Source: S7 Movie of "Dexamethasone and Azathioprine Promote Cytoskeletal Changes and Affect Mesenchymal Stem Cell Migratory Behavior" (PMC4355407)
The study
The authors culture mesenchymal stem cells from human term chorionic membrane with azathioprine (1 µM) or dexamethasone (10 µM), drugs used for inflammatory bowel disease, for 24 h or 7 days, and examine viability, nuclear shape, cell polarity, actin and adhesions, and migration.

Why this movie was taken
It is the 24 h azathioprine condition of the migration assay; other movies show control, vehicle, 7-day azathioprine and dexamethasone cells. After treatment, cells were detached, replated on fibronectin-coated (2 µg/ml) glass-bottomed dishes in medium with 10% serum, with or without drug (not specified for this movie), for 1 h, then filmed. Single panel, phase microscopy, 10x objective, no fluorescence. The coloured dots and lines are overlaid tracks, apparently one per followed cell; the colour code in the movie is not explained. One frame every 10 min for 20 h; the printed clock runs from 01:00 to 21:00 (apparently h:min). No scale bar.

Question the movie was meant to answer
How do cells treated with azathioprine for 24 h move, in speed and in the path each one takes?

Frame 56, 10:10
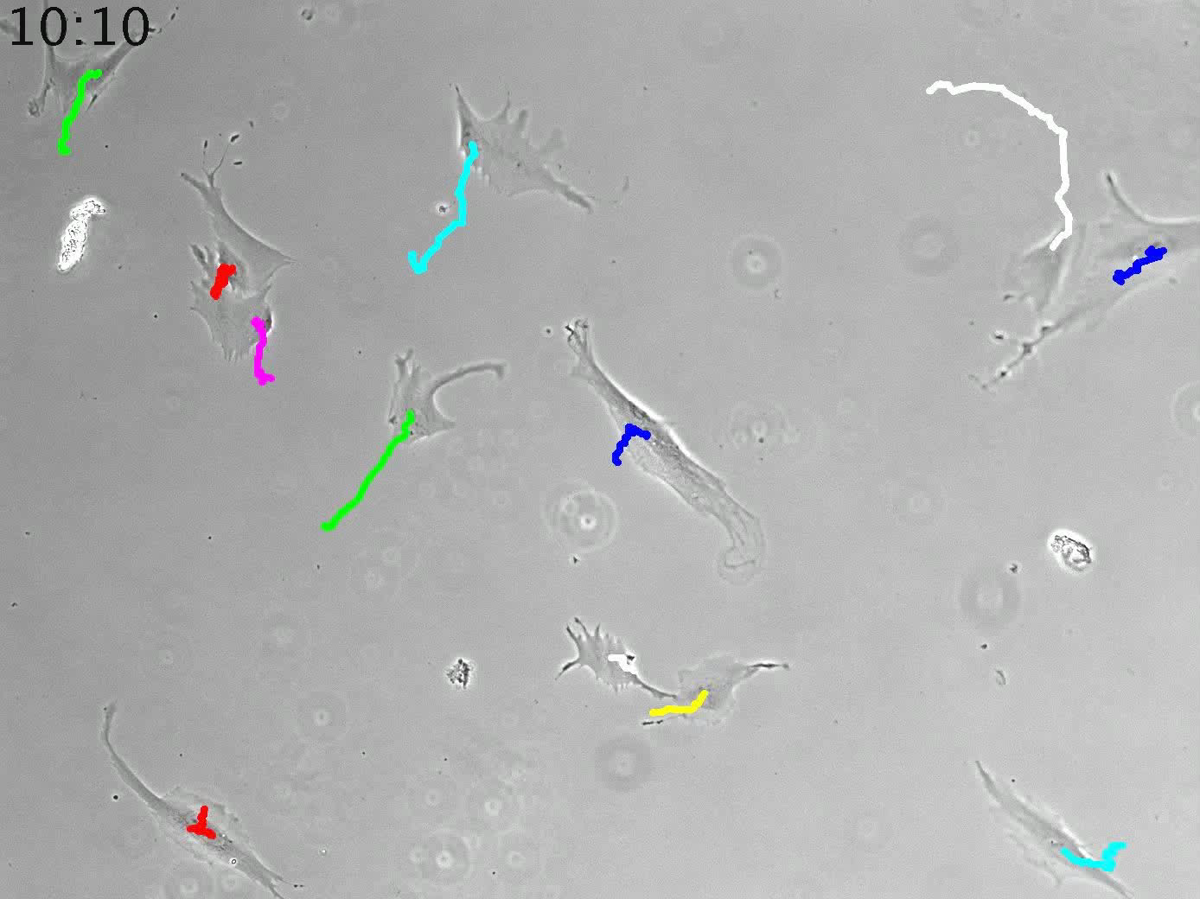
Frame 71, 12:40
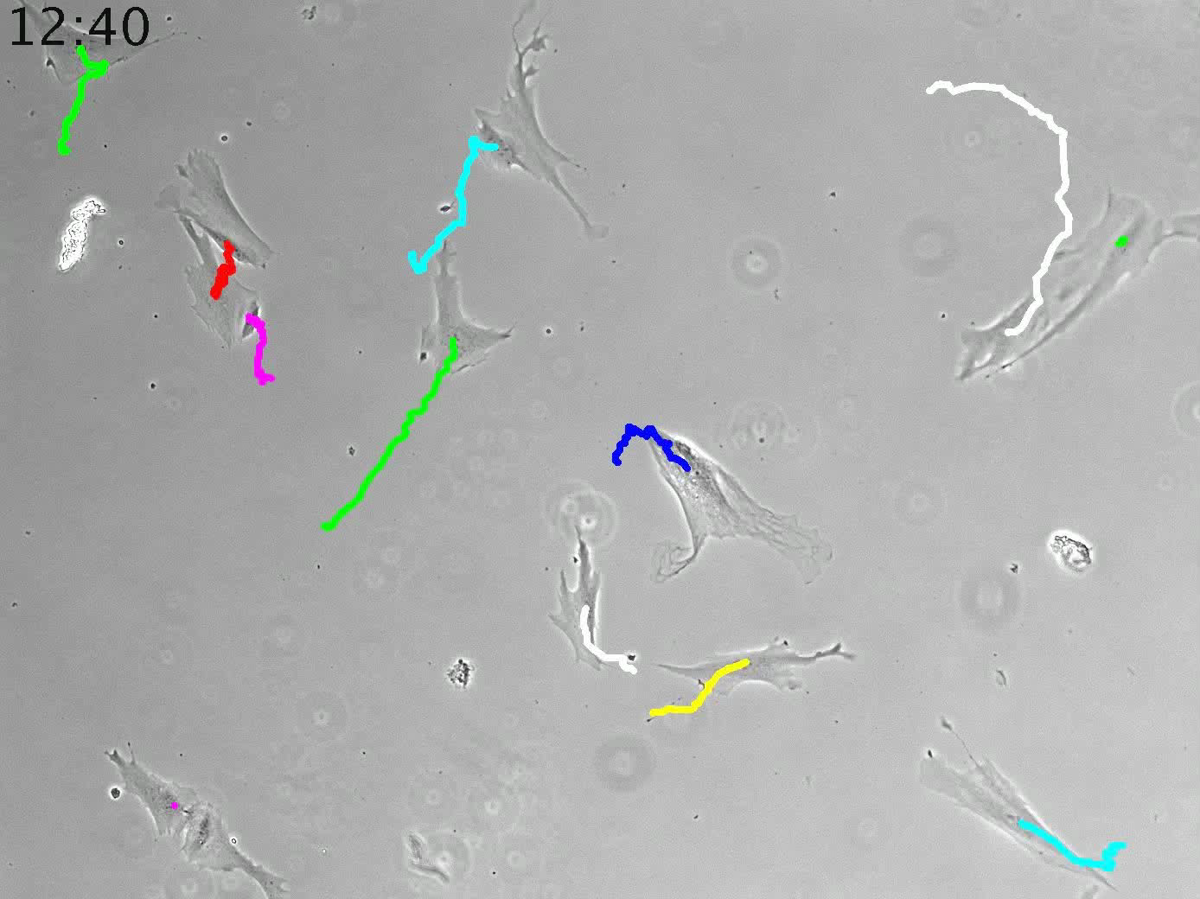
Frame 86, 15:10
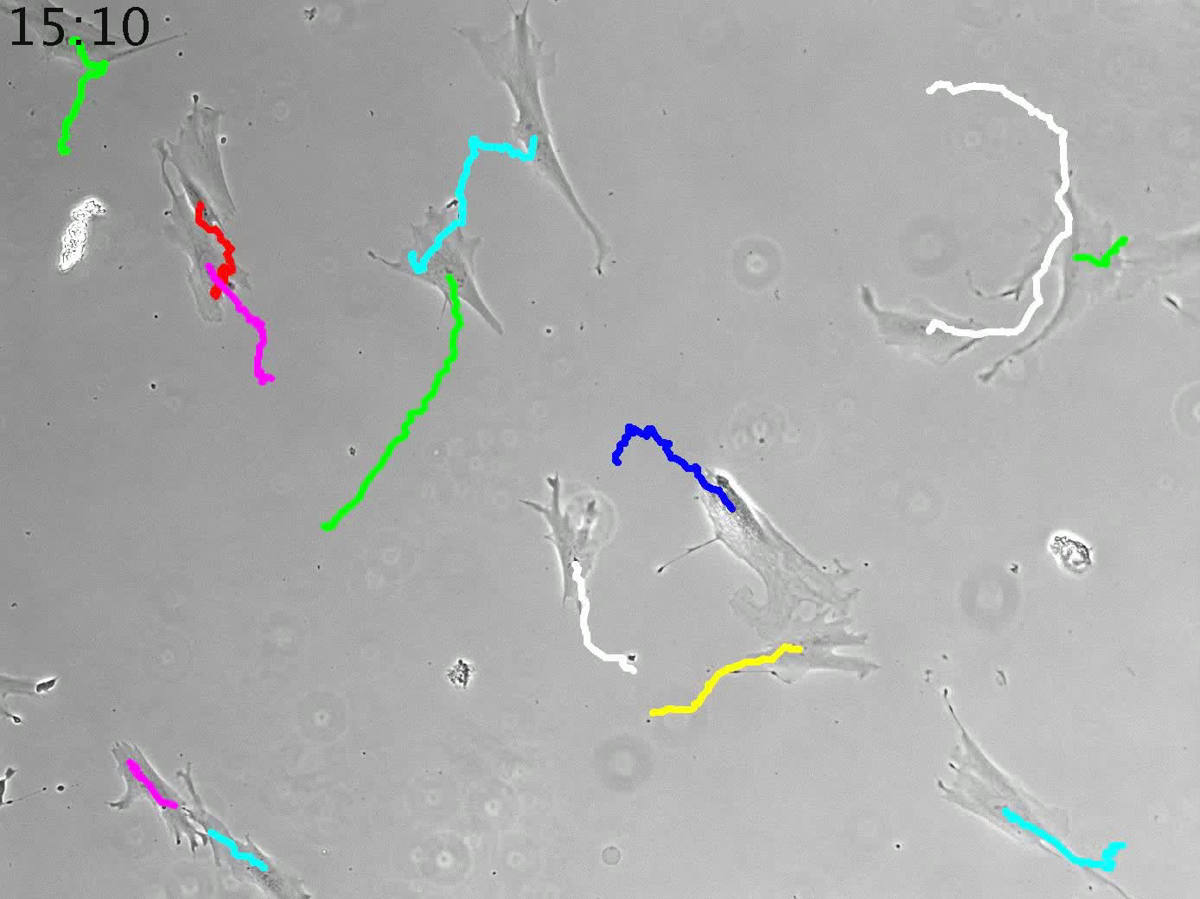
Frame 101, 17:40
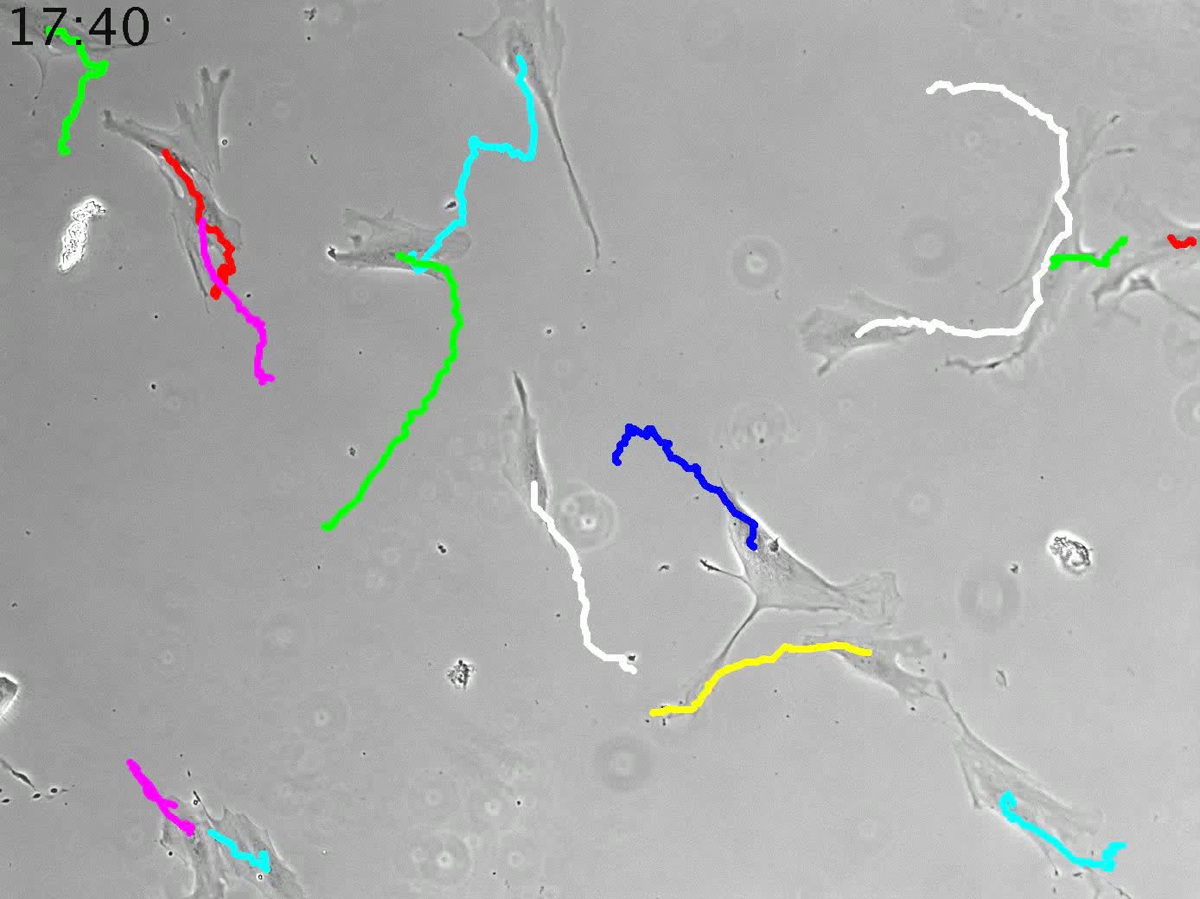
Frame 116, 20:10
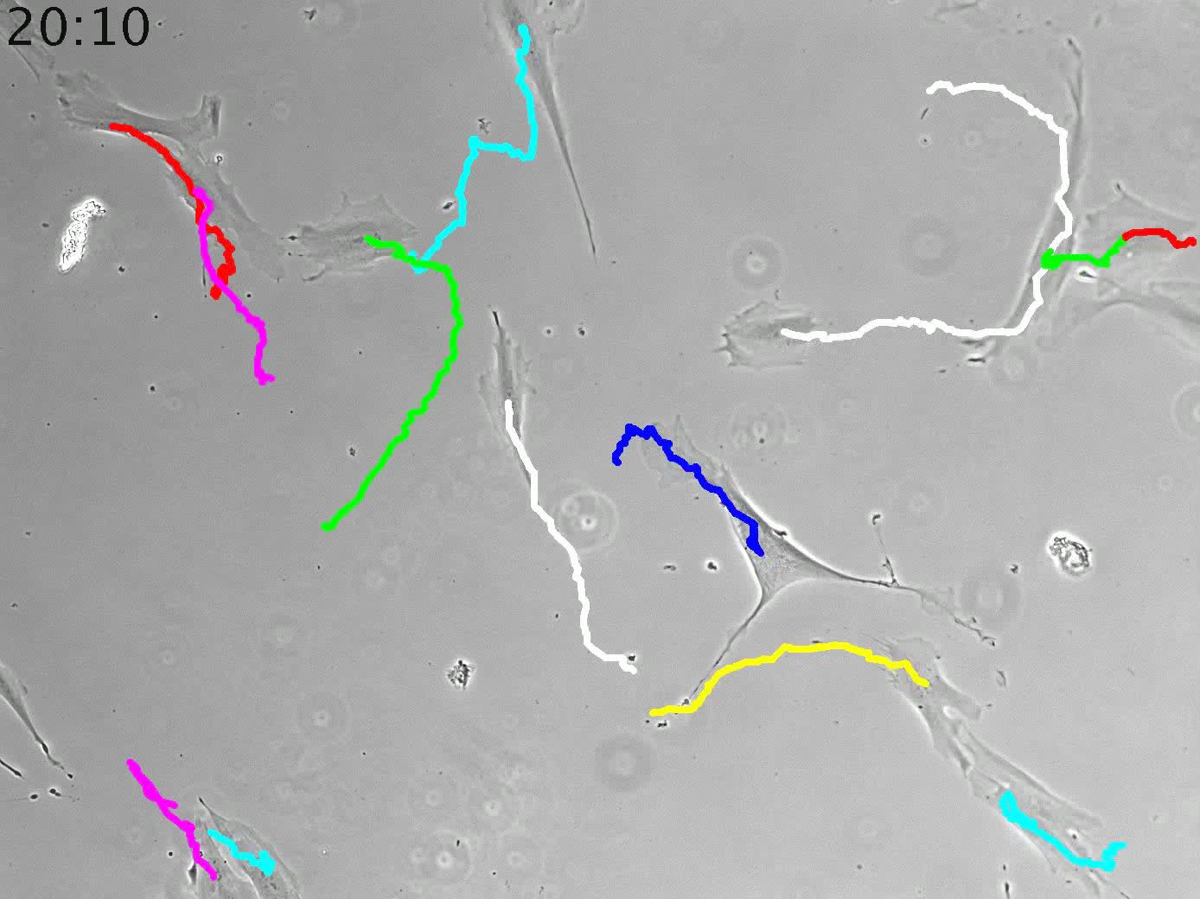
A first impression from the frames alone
A straight-moving cell slows and makes its sharpest turn on ground another cell vacated hours earlier. Seen: the small cell travels almost straight until about 12:40. It then slows and turns nearly a right angle at about 15:40-16:30, with its track crossing the start of the other cell's track. That other cell sat there for about the first 5-6 h and then left, so no living neighbour is evident at the turn. A possible second case is the upper cell of the close pair, which nearly stops from about 20:10 as its front nears the upper-left cell's first position. Known: migrating cells leave matrix and adhesive remnants that can steer later cells. Inference: an old footprint may work as a delayed signal. If so, sharp turns in this assay partly reflect the dish's history, which would confound path straightness as a drug readout. Chance overlap is quite possible with so few tracks.

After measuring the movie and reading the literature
Cell's turn on vacated ground is probably coincidence
One stem cell slows and bends its path over ground another cell had left, but its main drop in speed began before it got there, and in pooled tracks from six movies no extra turning or slowing was detected on such ground, although small effects could have been missed.

First, what could not be settled. No remnants were stained, turns were not aligned to the moment of footprint entry, movies were not tested one by one, and the slowing test has no working positive control. The conclusion is therefore 'no support', not disproof.

The observation is partly right. One green-tracked mesenchymal stem cell runs nearly straight for about six hours, then bends left over ground first held by the cyan-tracked cell. Its overlap with that ground rises from 31% at frame 73 to 79% at frame 93. No living process is seen touching it; measured gaps are 44-89 px over that interval.

The suggested sequence, reaching old ground, then slowing, then a sharp turn, does not hold well. Hourly displacement peaks at 53 px at 09:00 and is down to 32 by 11:00, when overlap is still zero. A smaller later fall, from 37 to 24 between 12:00 and 14:00, does coincide with overlap. The turn is a gradual bend over about three hours. In the frames a left protrusion lengthens and the body swings toward it while the rear corner stays put. A turn this large occurs in 68 of 92 tracks from six movies, though in only 5 of 12 in this movie, the cell included. It then leaves the site on the other side.

I ran a version of the first reader's test, pooling six movies (118 tracks, 107 measurable). Footprint here means ground another cell first occupied at least 2 h earlier. Away from living contact, from frame 40, cells turned 46.0 degrees on footprints and 42.5 off them (+3.5, CI -7.7 to 14.1; 45 tracks contribute on-footprint samples). Mirrored or rotated maps gave +2.4 to +9.7. Of 123 sharp turns, 46% fell on footprints against 44% of all 496 samples. Cells were slightly faster there (+2.9 px/h, CI 0.1 to 5.9), not slower. The turning measure does detect a known influence: living contact raised turning by 14.1 degrees (CI 5.0 to 23.1). It did not detect slowing at contact (-1.6, CI -3.9 to 0.5).

The second case, the upper cell of the close pair, has its living partner overlapping it, so it is not a clean example.

The source passages I read do not discuss this, and Fig 7 moves every path to a common origin. The idea has precedent: epithelial cells leave footprints that make later cells faster and more persistent, and fibroblasts leave tracks that cancer cells follow.

Most likely this is a chance crossing by a cell already slowing. These movies give no support for footprints confounding path straightness; in the same pooled tracks, living contact is the influence that shows.

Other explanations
1. A vacated footprint (matrix or membrane remnants) steers the cell: about 10%. For: timing of the bend; precedent in other cells. Against: pooled turning test, early speed drop, free passage through the site. Published self-type footprints gave faster, more persistent motion. Not tested: staining of remnants, time-aligned footprint entry, conditioned dishes.
2. Living-neighbour influence (cyan cell's trailing process 44-89 px away, the cell turning away from it): about 10%. For: contact raises turning in the pooled data. Against: no touch seen here at 10 min intervals; finer contacts cannot be excluded.
3. A particle left by the cyan cell (frames 36-50) near the upper protrusions in frames 83-90: about 5%. Against: the bend begins earlier.
Tracking artefact: excluded for this cell, whose body moves with its track.
Second case (upper cell of the close pair): its living partner overlaps it through frame 121; hourly displacement fluctuates, 14.6 px at frame 103, 29.7 at 109, 14.8 at 115, 10.9 at 121. It does slow at the end, but is not a contact-free case.

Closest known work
Nearest: PMC8257581 (opened, passages). MDCK, Caco2 and RPE1 cells; long-lived footprints, in MDCK containing fibronectin and laminin; cells replated on conditioned ground move faster and more persistently, with 4-fold higher 2D diffusion. Same: ground used by earlier cells changes later movement. Differs: epithelial cells, whole conditioned fields, opposite sign to slowing and turning.
PMC10431708 (opened, passages): cancer-associated fibroblasts leave integrin beta5 membranous tracks on glass, stable for days, and cancer cells migrate along them. Differs: follower cell type, and following rather than turning.
PMC9926842 (search abstract only, a check, not opened): bone-marrow MSCs form migrasomes with retraction fibres.
Left as new: nothing established. Only the untested possibility of the same kind of effect between chorionic MSCs.

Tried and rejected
Central (blue) cell's process as a second footprint: overlap only 1-6% in frames 69-93. Disc around the tracked point instead of body overlap: turn difference +0.7 (CI -10.8 to 11.5), speed +1.9 px/h (CI -0.9 to 5.1), frames 40 on. All frames, body overlap: turn -2.7 (CI -13.3 to 7.2), speed +4.0 (CI 1.4 to 6.5), but a rotated map also gave +2.9 (CI 0.4 to 5.4). First whole-movie scripts gave no output and were rewritten at half resolution.
Not run: turns and speeds aligned to footprint entry or border, per-movie tests, ground graded by hours since vacated. Limits: white overlay tracks omitted; untracked cells count as living contacts but not as footprints; splitting touching cells is approximate; several thresholds tried on one dataset without correction; one field per condition; no scale bar, so pixels only.

